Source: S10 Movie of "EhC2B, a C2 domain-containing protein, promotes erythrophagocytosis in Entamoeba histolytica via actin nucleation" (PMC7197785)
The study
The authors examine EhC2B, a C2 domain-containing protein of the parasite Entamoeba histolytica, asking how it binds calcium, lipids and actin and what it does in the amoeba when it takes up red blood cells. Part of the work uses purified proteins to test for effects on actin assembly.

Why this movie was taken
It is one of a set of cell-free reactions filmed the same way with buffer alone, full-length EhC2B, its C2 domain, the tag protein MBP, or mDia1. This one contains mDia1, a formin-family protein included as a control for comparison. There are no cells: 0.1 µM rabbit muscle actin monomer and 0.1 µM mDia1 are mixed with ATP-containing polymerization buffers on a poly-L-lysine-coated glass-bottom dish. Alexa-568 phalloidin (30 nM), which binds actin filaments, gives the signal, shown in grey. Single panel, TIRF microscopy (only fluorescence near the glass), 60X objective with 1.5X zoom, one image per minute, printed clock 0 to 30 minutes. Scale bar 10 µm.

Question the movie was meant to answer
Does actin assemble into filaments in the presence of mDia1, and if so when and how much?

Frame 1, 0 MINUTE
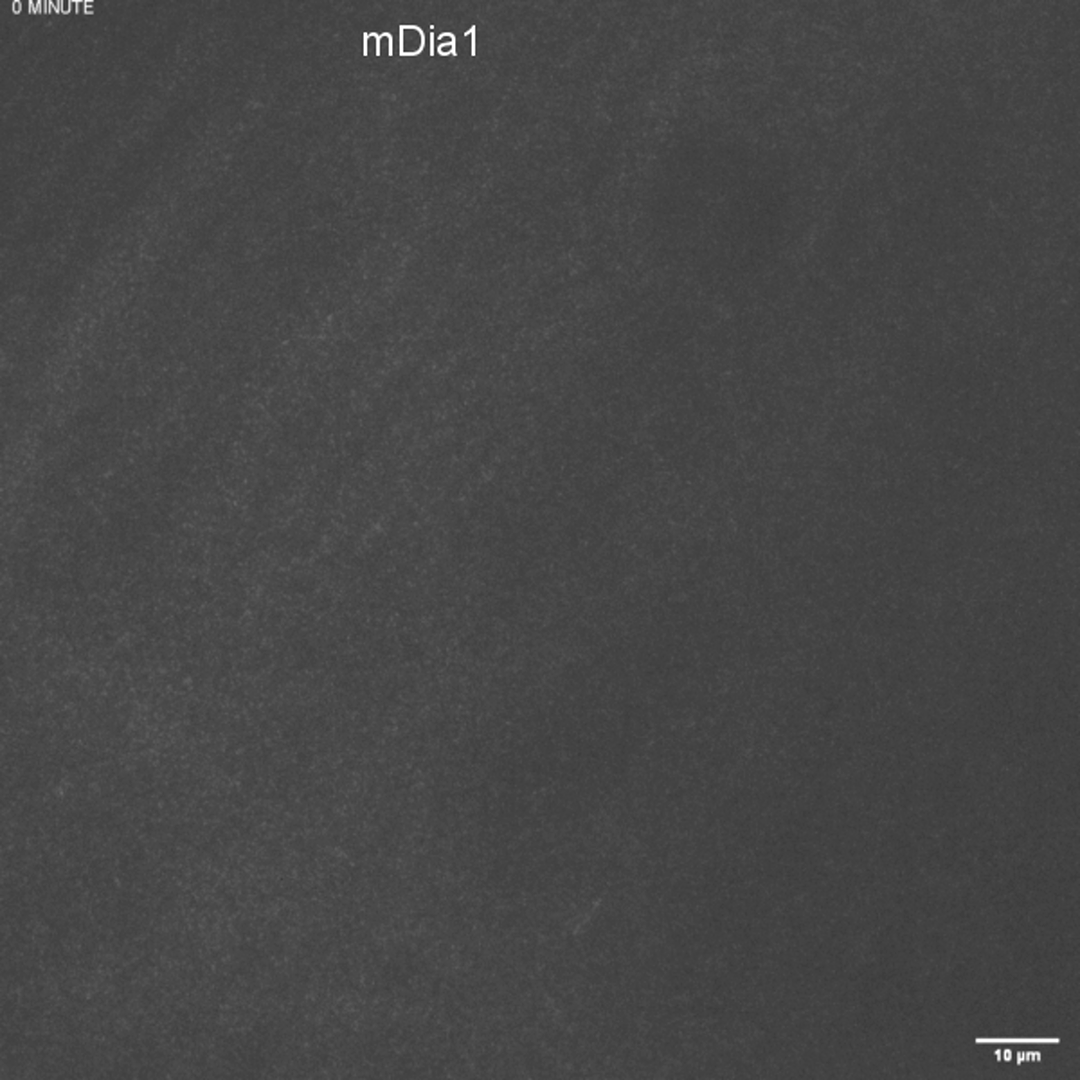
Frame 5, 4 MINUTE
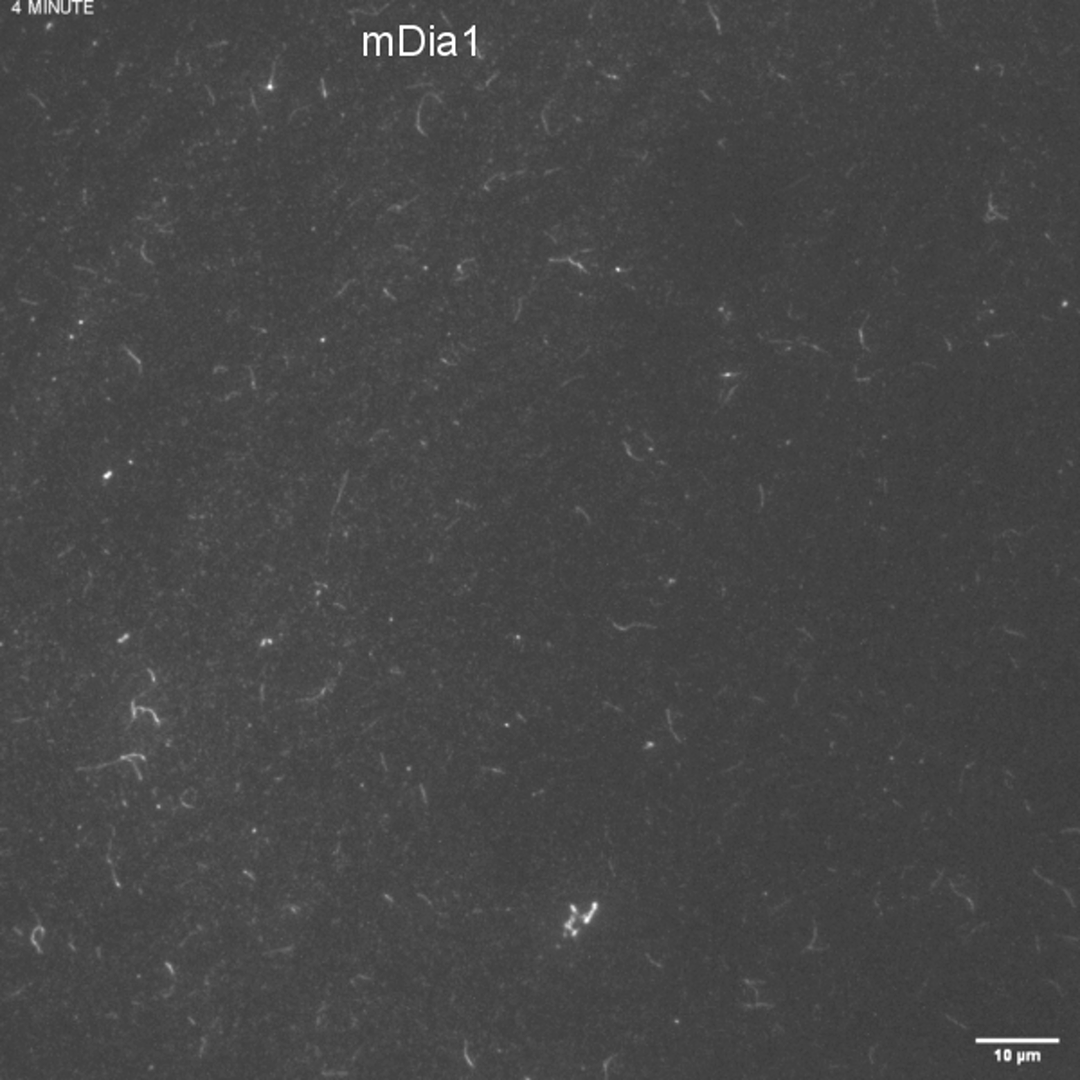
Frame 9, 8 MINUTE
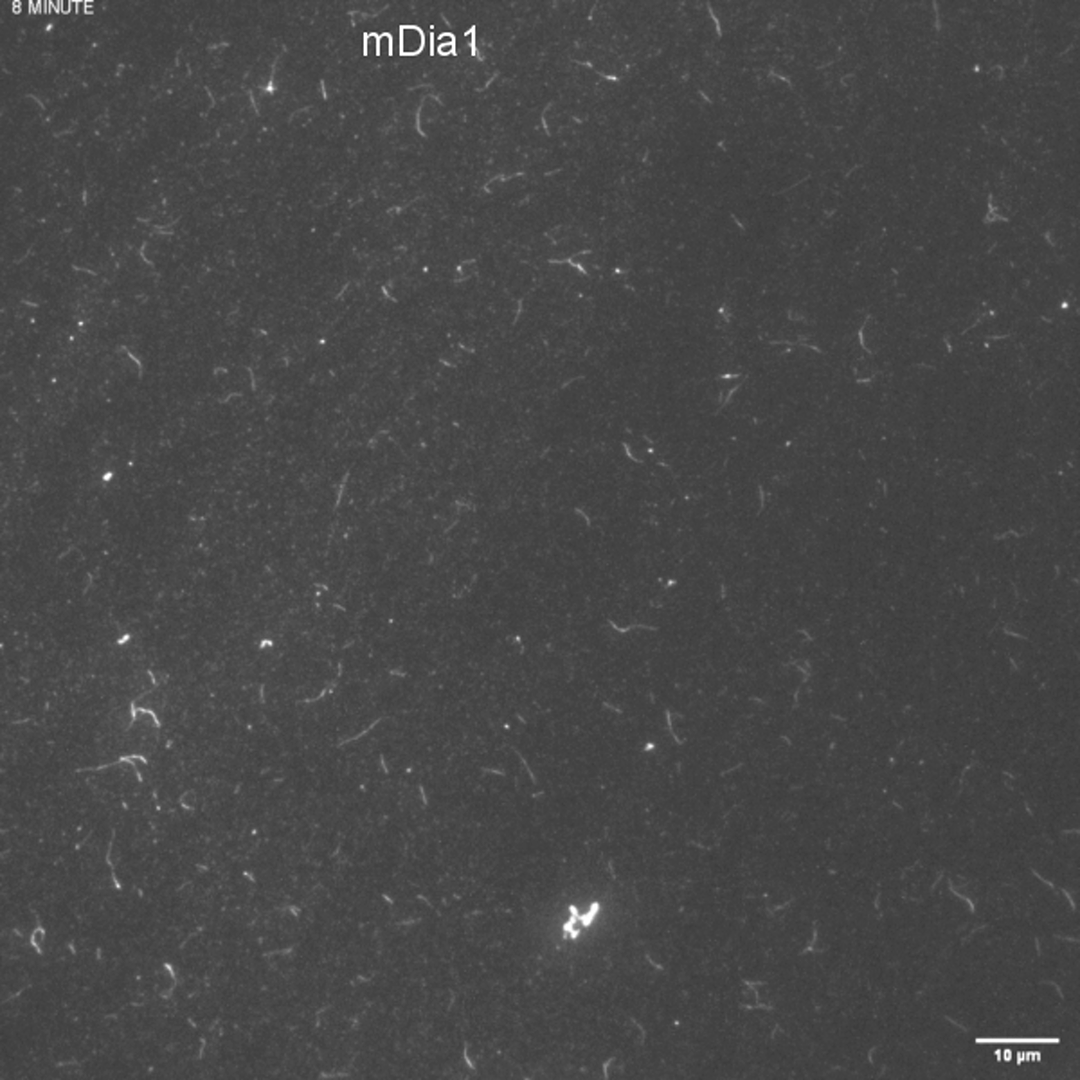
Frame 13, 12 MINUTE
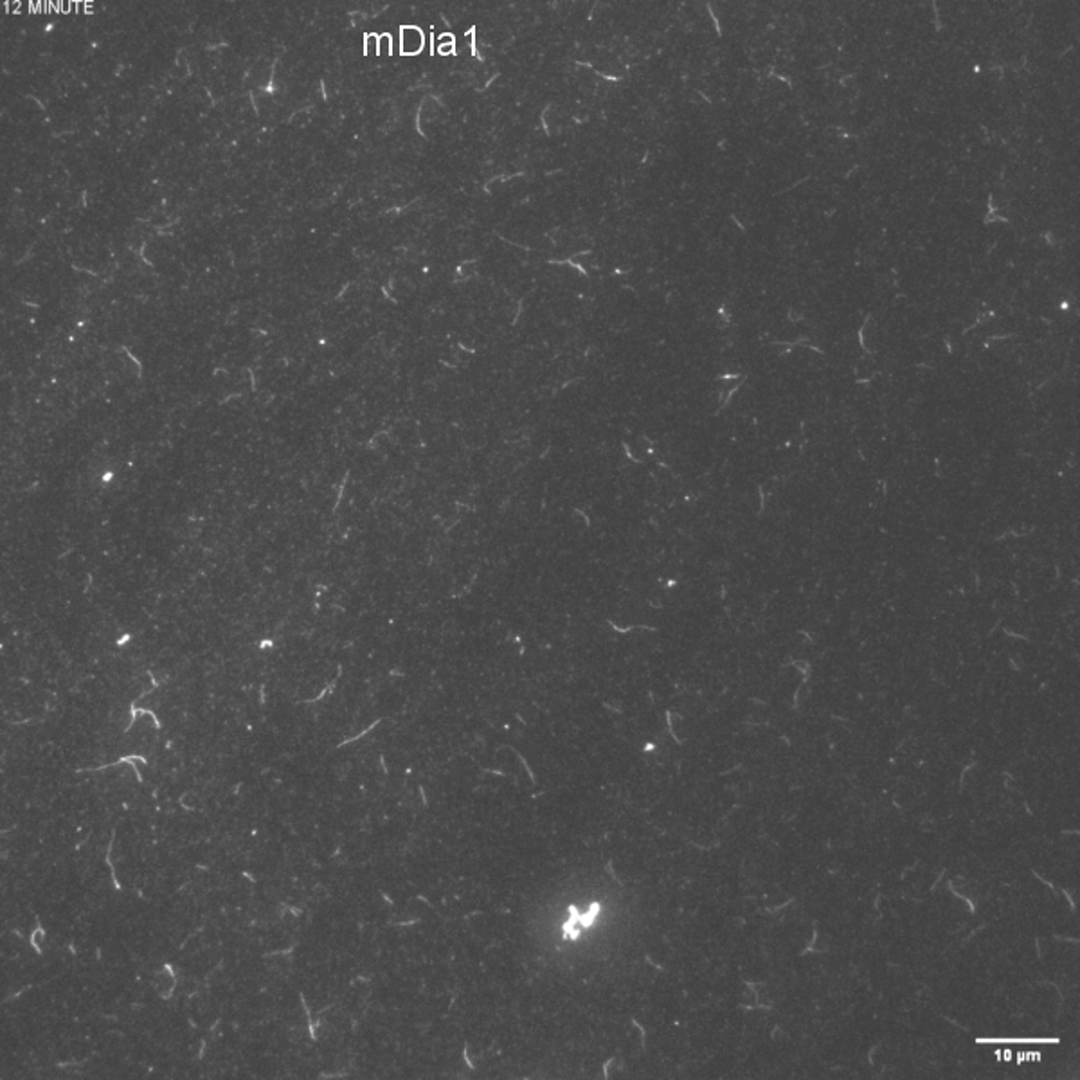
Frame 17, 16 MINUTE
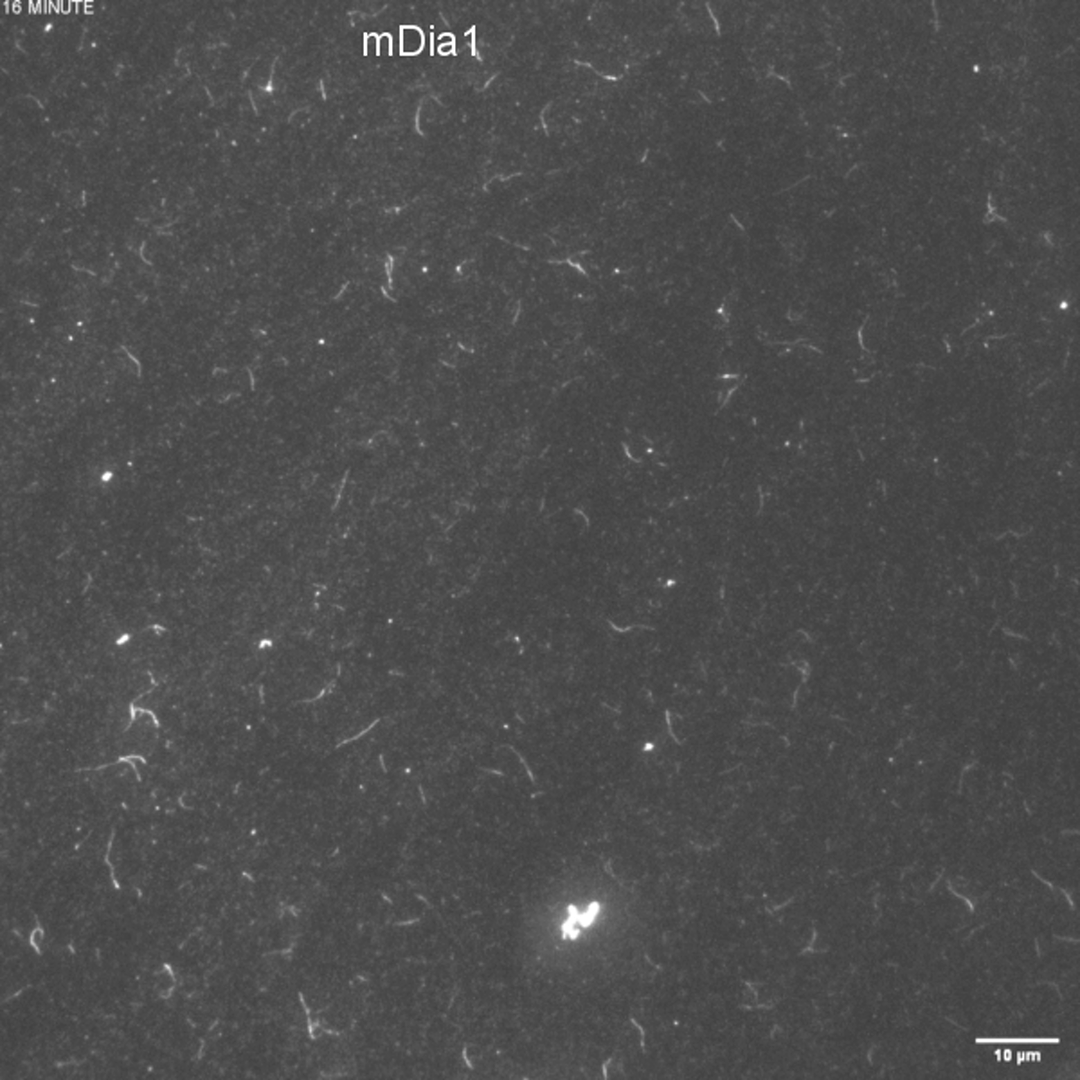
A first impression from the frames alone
Many filaments brighten in place along nearly their full contour instead of lengthening. By minute 1 many filaments are faint along nearly their final shape, and they then brighten with ends and curvature nearly fixed. Phalloidin binds slowly at 30 nM, so the apparent onset of assembly may largely be the onset of labelling, with the polymer made during mixing or before the first image. That would change what time course this assay measures, for EhC2B as well as mDia1. Pre-existing seeds in the actin stock are another source.

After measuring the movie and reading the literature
Actin filaments appear nearly whole, then slowly brighten
In this test-tube film of actin with mDia1, most of the longer filaments measured were already close to full length while less than half as bright as they would become, so the slow rise in light is not simply filaments growing, although what causes it was not tested.

What cannot be tested comes first: these movies hold no labelling-only control, so the cause of the brightening is inferred.

What is seen is firm. In the mDia1 movie, 73 filaments brighten from a faint signal at minute 0 to a plateau near minute 10 and stay there. The minute-0 signal lies on the later contours, so some polymer was already at the glass. Among the 20 longest filaments, 16 are present by minute 2; all 16 then have at least 80% of their final length and none has more than half its final brightness. Simulated tip growth over 4 minutes, with the same noise and brightness curve, never gives 90% length at minute 2; 11 of 20 real filaments do. Growth completed within 2 minutes is harder to exclude: it is separable only at minute 1, where 7 of 20 exceed 90% against none simulated. The four late filaments appear along their length with end lags under 1 minute; one is 5.5 µm long, far more than nominal 0.1 µM actin should add in that time (textbook rate).

Some measurements disagree. Six of 20 have uneven ends beyond the brightening model, and 5 of 15 matched filaments are longer later. A late arc fills from its middle. All ten late arrivals are dimmer than residents at the same clock time, which labelling in solution would not predict.

Slow phalloidin binding remains the leading single cause, at about even odds: the time constant of 4-5 minutes is the expected order at 30 nM. Settling into the evanescent layer and lateral joining probably contribute. The paper does not fix when phalloidin was added relative to its 2-minute incubation.

Among other movies, gradual brightening recurs in EhC2B (6 of 7 contours, on a changing background). Buffer objects arrive bright (2 of 2); C2 and MBP are mixed. The finding therefore belongs to the mDia1 reaction and perhaps EhC2B, not the whole set.

The paper describes elongating filaments and plots no lengths; Fig 5H shows similar filament shapes at 5 and 10 minutes. Pyrene curves in Fig 5D and S9 support mDia1-driven assembly without phalloidin, so the activity is not in doubt, only the timing read from TIRF. Whether polymer came from nucleation during mixing, seeds or better capture is open.

That phalloidin signal depends on probe binding is known (PMC12305204). This is a modest caution about one assay. Phalloidin added to ready-made filaments on this glass, beside directly labelled actin, would decide it.

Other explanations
1. Tip elongation over 4 min or more as the general cause: against, 11 of 20 at >=0.9 length at min 2 against 0% simulated. 0.04. Some filaments may lengthen: 5 of 15 matched are longer later.
2. Elongation finished within the first 1-2 min (or in the incubation), then labelling: shares the labelling claim. Min-1 lengths (7 of 20 at >=0.9, simulated 0%) speak against a full 2-min growth; shorter is not excluded by pixels, only by nominal rates. 0.13.
3. Settling or zippering into the evanescent layer as main cause: for, dim late arrivals 10 of 10 and the arc; against, steady spot width and a shared curve. 0.2; likely contributor.
4. Lateral joining or bundling as main cause: for, side arms on hooked structures and stepwise additions in C2 and MBP; against, smooth saturating rise in most of 73. 0.1.
5. Focus, drift, scaling: against, checks. 0.03.
Source of the polymer is a separate question: mDia1 nucleation during mixing, stock seeds, or capture at the glass. Buffer shows few filaments, so the added protein matters, but single movies cannot say how. High-speed clearing is described for pyrene-actin, not for TIRF actin.

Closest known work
Nearest opened: PMC12305204 (passages): uneven fluorescence of pre-formed filaments incubated with phalloidin for 15 min, attributed to non-uniform binding. Same: phalloidin signal does not simply report actin. Differs: ready-made filaments, no nucleation assay, no labelling time course in the passages read. It cites De La Cruz and Pollard 1994, 1996 on binding kinetics, the true antecedent, which I could not open. Also passages of PMC7360965 and PMC11390976, phalloidin-bound structures; PMC5610305, critical concentration; PMC5969902, mDia1 elongation; PMC10216264, TIRF elongation. Left as new: only the measured length-versus-brightness split in this one published assay.

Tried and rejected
Thresholded length over time: confounded by brightness; replaced by self-normalised profiles checked on simulated growth. First growth simulations had constant brightness and were too easy; rerun with the real brightness curve, after which 2-min growth is separable only at min 1. Automatic new-object hits after min 9 in the mDia1 movie decline and are not arrivals. My earlier claim that the control movies generally show whole, full-brightness arrivals was narrowed: true in buffer (2 of 2), mixed in C2 and MBP. Pure labelling rejected as complete explanation. Ten searches found no direct precedent.

